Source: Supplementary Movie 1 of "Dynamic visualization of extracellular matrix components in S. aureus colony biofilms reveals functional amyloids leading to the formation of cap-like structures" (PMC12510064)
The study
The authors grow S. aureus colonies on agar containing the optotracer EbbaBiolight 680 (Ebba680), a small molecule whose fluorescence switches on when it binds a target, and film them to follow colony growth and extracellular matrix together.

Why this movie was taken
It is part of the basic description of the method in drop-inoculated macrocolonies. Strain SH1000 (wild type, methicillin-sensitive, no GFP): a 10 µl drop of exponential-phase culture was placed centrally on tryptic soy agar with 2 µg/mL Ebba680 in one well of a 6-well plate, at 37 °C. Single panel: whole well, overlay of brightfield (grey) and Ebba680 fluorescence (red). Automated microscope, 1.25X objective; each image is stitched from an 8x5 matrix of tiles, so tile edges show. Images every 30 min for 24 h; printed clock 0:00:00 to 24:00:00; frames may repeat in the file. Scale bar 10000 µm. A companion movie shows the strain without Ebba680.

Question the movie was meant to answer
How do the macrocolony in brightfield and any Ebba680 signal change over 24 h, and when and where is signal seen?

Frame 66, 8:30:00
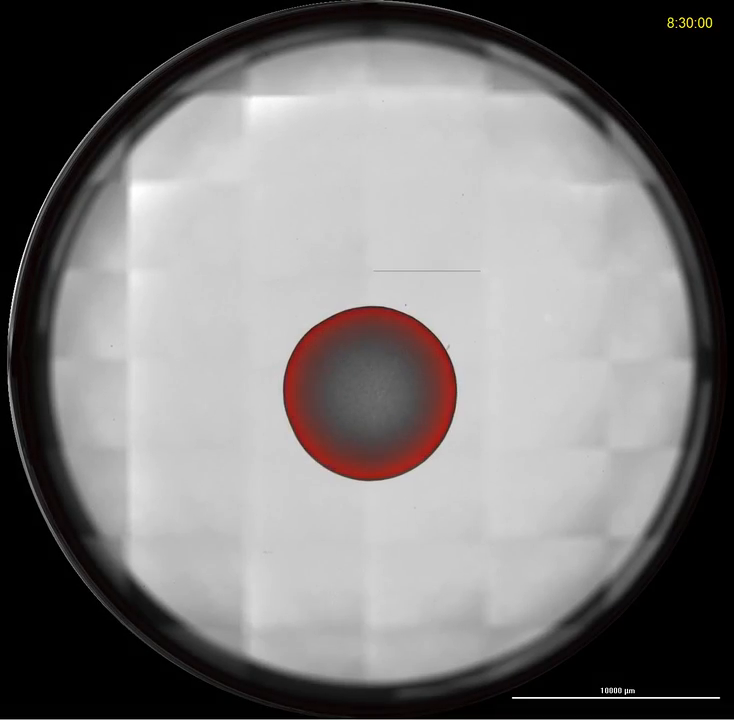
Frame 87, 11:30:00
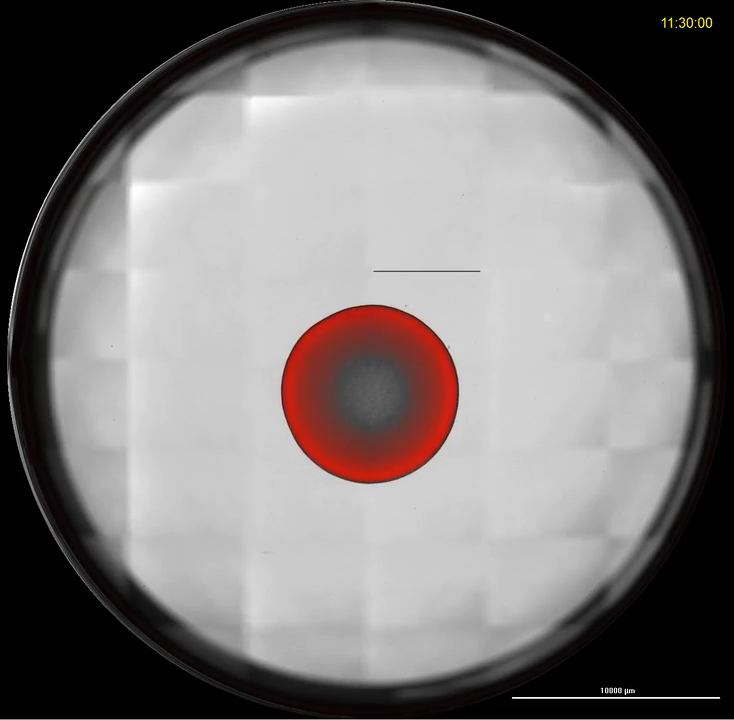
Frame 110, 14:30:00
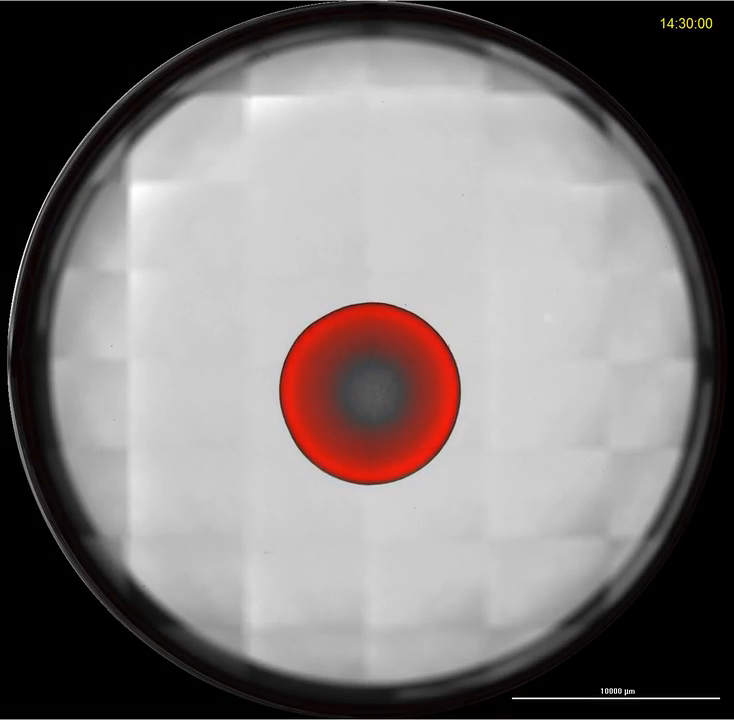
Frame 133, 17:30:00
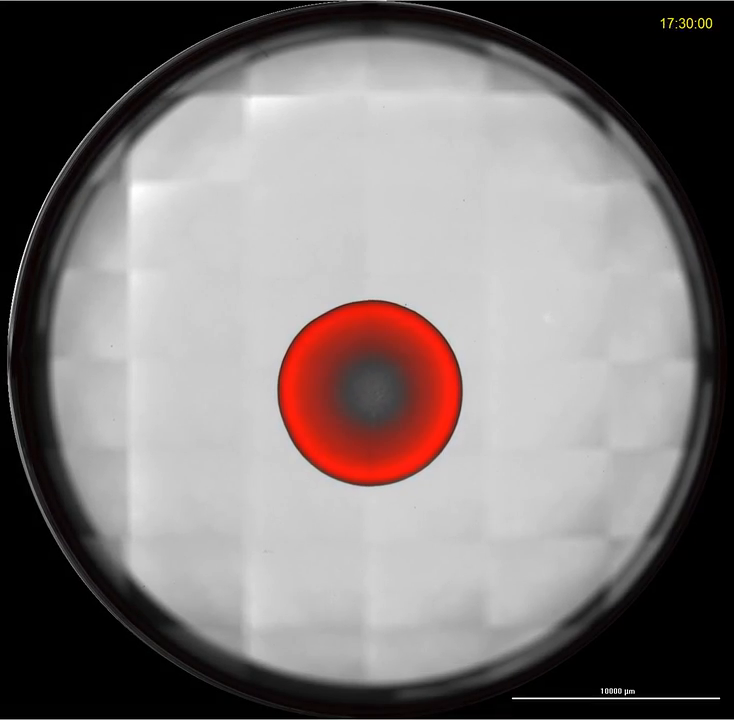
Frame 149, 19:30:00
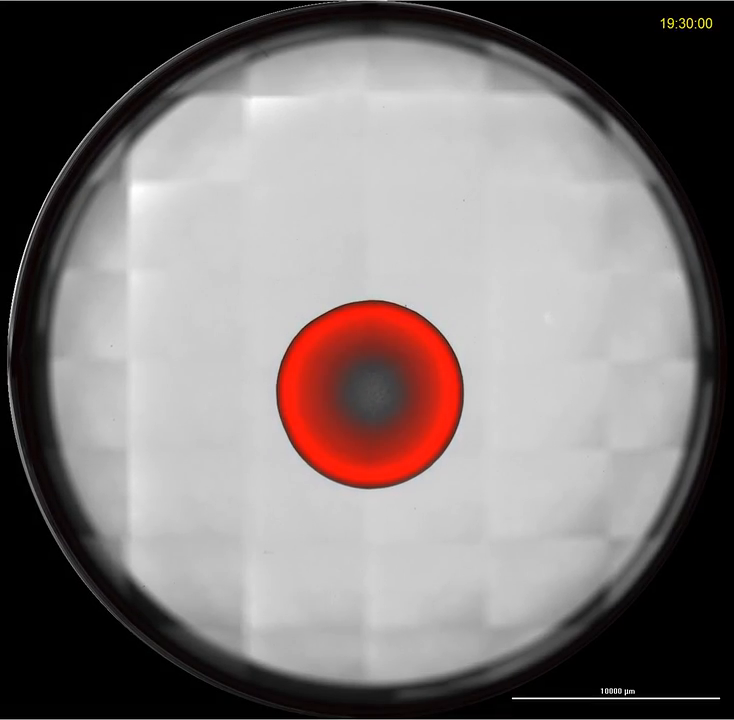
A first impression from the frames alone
The delay before new edge biomass lights up appears to lengthen with colony age. The dim margin is about 0.1 mm wide at 8:30 and about 0.2 mm at 24:00, while the rim advances at roughly 0.03 mm per hour. Width divided by speed gives a delay between arrival of edge cells and strong signal of about 3 h early and 6 to 7 h late. The margin is also dark in brightfield, so overlay masking, which can hide signal in the pale core, does not explain its dimness. It is the one place where the match between optical darkness and visible signal breaks down. Late edge cells may thicken more slowly, make less target as agar nutrients fall, or meet tracer-depleted agar. Edge refraction could also make a thin layer look dark, and the width is near the resolution limit.

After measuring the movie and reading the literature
Colony's dim rim widens, mostly as edge slopes
In one dyed wild-type Staphylococcus aureus colony the dim rim outside the glowing band widens after about 12 hours, and an undyed colony shows a similar widening in its optical density, which suggests that the rim is mainly thinner new growth spreading beyond the original drop.

What could not be tested comes first: there is no thickness profile, no raw fluorescence and no second dyed wild-type macrocolony. What follows is one colony, with three comparison movies.

A drop of S. aureus leaves a disc whose rim grows dense first; new growth then creeps outward. The reader saw that the outermost strip stays dim and widens, and inferred that late edge growth takes longer to light up.

The widening is real: depth to half-peak red goes from 2.0 px (96 um) at 8:30 to 4.5 px (217 um) at 24:00, in 4 of 4 quadrants, without a step at the plate shifts. The edge advances at a near-steady 28-32 um/h after 11 h.

Width over speed overstates the delay, since the half-peak level rises with time. Timing fixed levels at fixed places gives about 2.2 h for tissue reached at 8-12.5 h and 3.5 h at 19 h (level 60), or 3.8 to 6.0 h (level 100), with lengthening in 8 of 8 octants. At the lowest level nothing clearly lengthens. Red alone, free of the overlay's blend, is nearly flat at level 120 but lengthens from 4.6 to 7.1 h at 150, and falls 20% at 3 px depth after 14 h.

The likeliest reason is shape. The red peak stays at 82 px, by the drop's 83 px rim, while the edge moves from 87 to 93 px. In 3 of 3 other macrocolony movies the darkest ring also stays put. In dye-free SH1000, depth to 80% of peak optical density doubles from 2.25 to 4.5 px. The margin is lighter than the ring inside it, contrary to the reader's argument. Signal gain also slows across the colony (Fig 1F), yet the late edge still gains faster than unsaturated tissue inside, which speaks against edge tracer depletion.

Several measurements oppose this. The dyed movie's own brightfield shoulder hardly widens (1.5 to 1.75 px at 80%), perhaps because the overlay floors it. Undyed optical density at 3 px is nearly constant while red falls 20%. The agr mutant's red at that depth does not fall, though its signal is barely above grey. So weaker target production at the late front remains possible, at about 20% as main cause.

The nearest paper opened outside the source reports an unlit growing fringe in Salmonella with the same dye. The source plots a late edge lag in single-cell colonies of two other strains. New here is only the time course in one SH1000 colony.

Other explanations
1. Less target made per cell in late edge growth (nutrients, oxygen, quorum state). FOR: 20% fall in red at 3 px against 0-10% in undyed optical density near the edge; agr mutant red at that depth does not fall (46-48). AGAINST: no thickness; one colony; in SH1001 red is only about 12 levels above grey at 3 px, so that comparison is weak; optical density at 1.5-2 px in this movie does fall 9-14%. About 20% as main cause.
2. Tracer depletion at the edge. FOR: gain slows everywhere. AGAINST: at 23 h the newest edge tissue gains 13-14 levels/h against 1.7-2.7 at 50-70 px. Global depletion is not excluded; no dose series. About 5%.
3. Display: peak-relative threshold, clipping, blend, chroma blur. FOR: effect absent at level 20 and nearly flat at red 120. AGAINST: red at fixed depth falls; blur cannot drive 2 to 4.5 px. Inflates the effect; about 10% as whole cause.
4. Plate shift or channel misregistration. AGAINST: begins by 14 h, 4 of 4 quadrants, no step. The wider lower side at 24 h (5.0 px) may be partly this. Under 2%.

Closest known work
PMC8605384 (opened), nearest outside the source: Salmonella macrocolonies with the same dye; the fringe stays predominantly green for 60 h, growth precedes matrix at each place, growth is most pronounced at the inoculum edge. Differs: other species and target; no change of the delay with colony age in the passages read.
PMC12510064 (opened): the source; late edge lag in JE2 and Cl1149 colonies, other inoculum and time.
PMC12106844 (opened, passages read): E. coli colonies keep radial speed while vertical growth slows. A possible mechanism; no matrix signal.
PMC6119863, PMC9122948: search results only, not opened.
Left as new: only the measurement that the edge delay is flat to about 12 h and then lengthens in one SH1000 macrocolony, and that the band is anchored at the drop rim.

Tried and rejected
First segmentation returned nothing; fixed in a check. Red-minus-grey was checked against red alone once the maximum-type blend was found: SH1001's apparent late lengthening in red-minus-grey (delay to 20: 3.8 to 5.5 h) nearly vanishes in red alone. Plate shift, quadrants and repeated frames do not explain the widening. Rejected: the reader's claim that the margin is the one place where darkness and signal part; in undyed SH1000 the margin is less dark than the ring inside it (OD 0.68 at 2 px, 1.15 at 8 px). A check stopped before mmc10 and a check caught only part of it; a check covers it to 20 h. Undyed SH1000 radii jump with stage shifts, so no arrival times were taken there. Not possible here: raw fluorescence, thickness profiles, tracer dose series. Literature search reached only open papers by title and abstract.

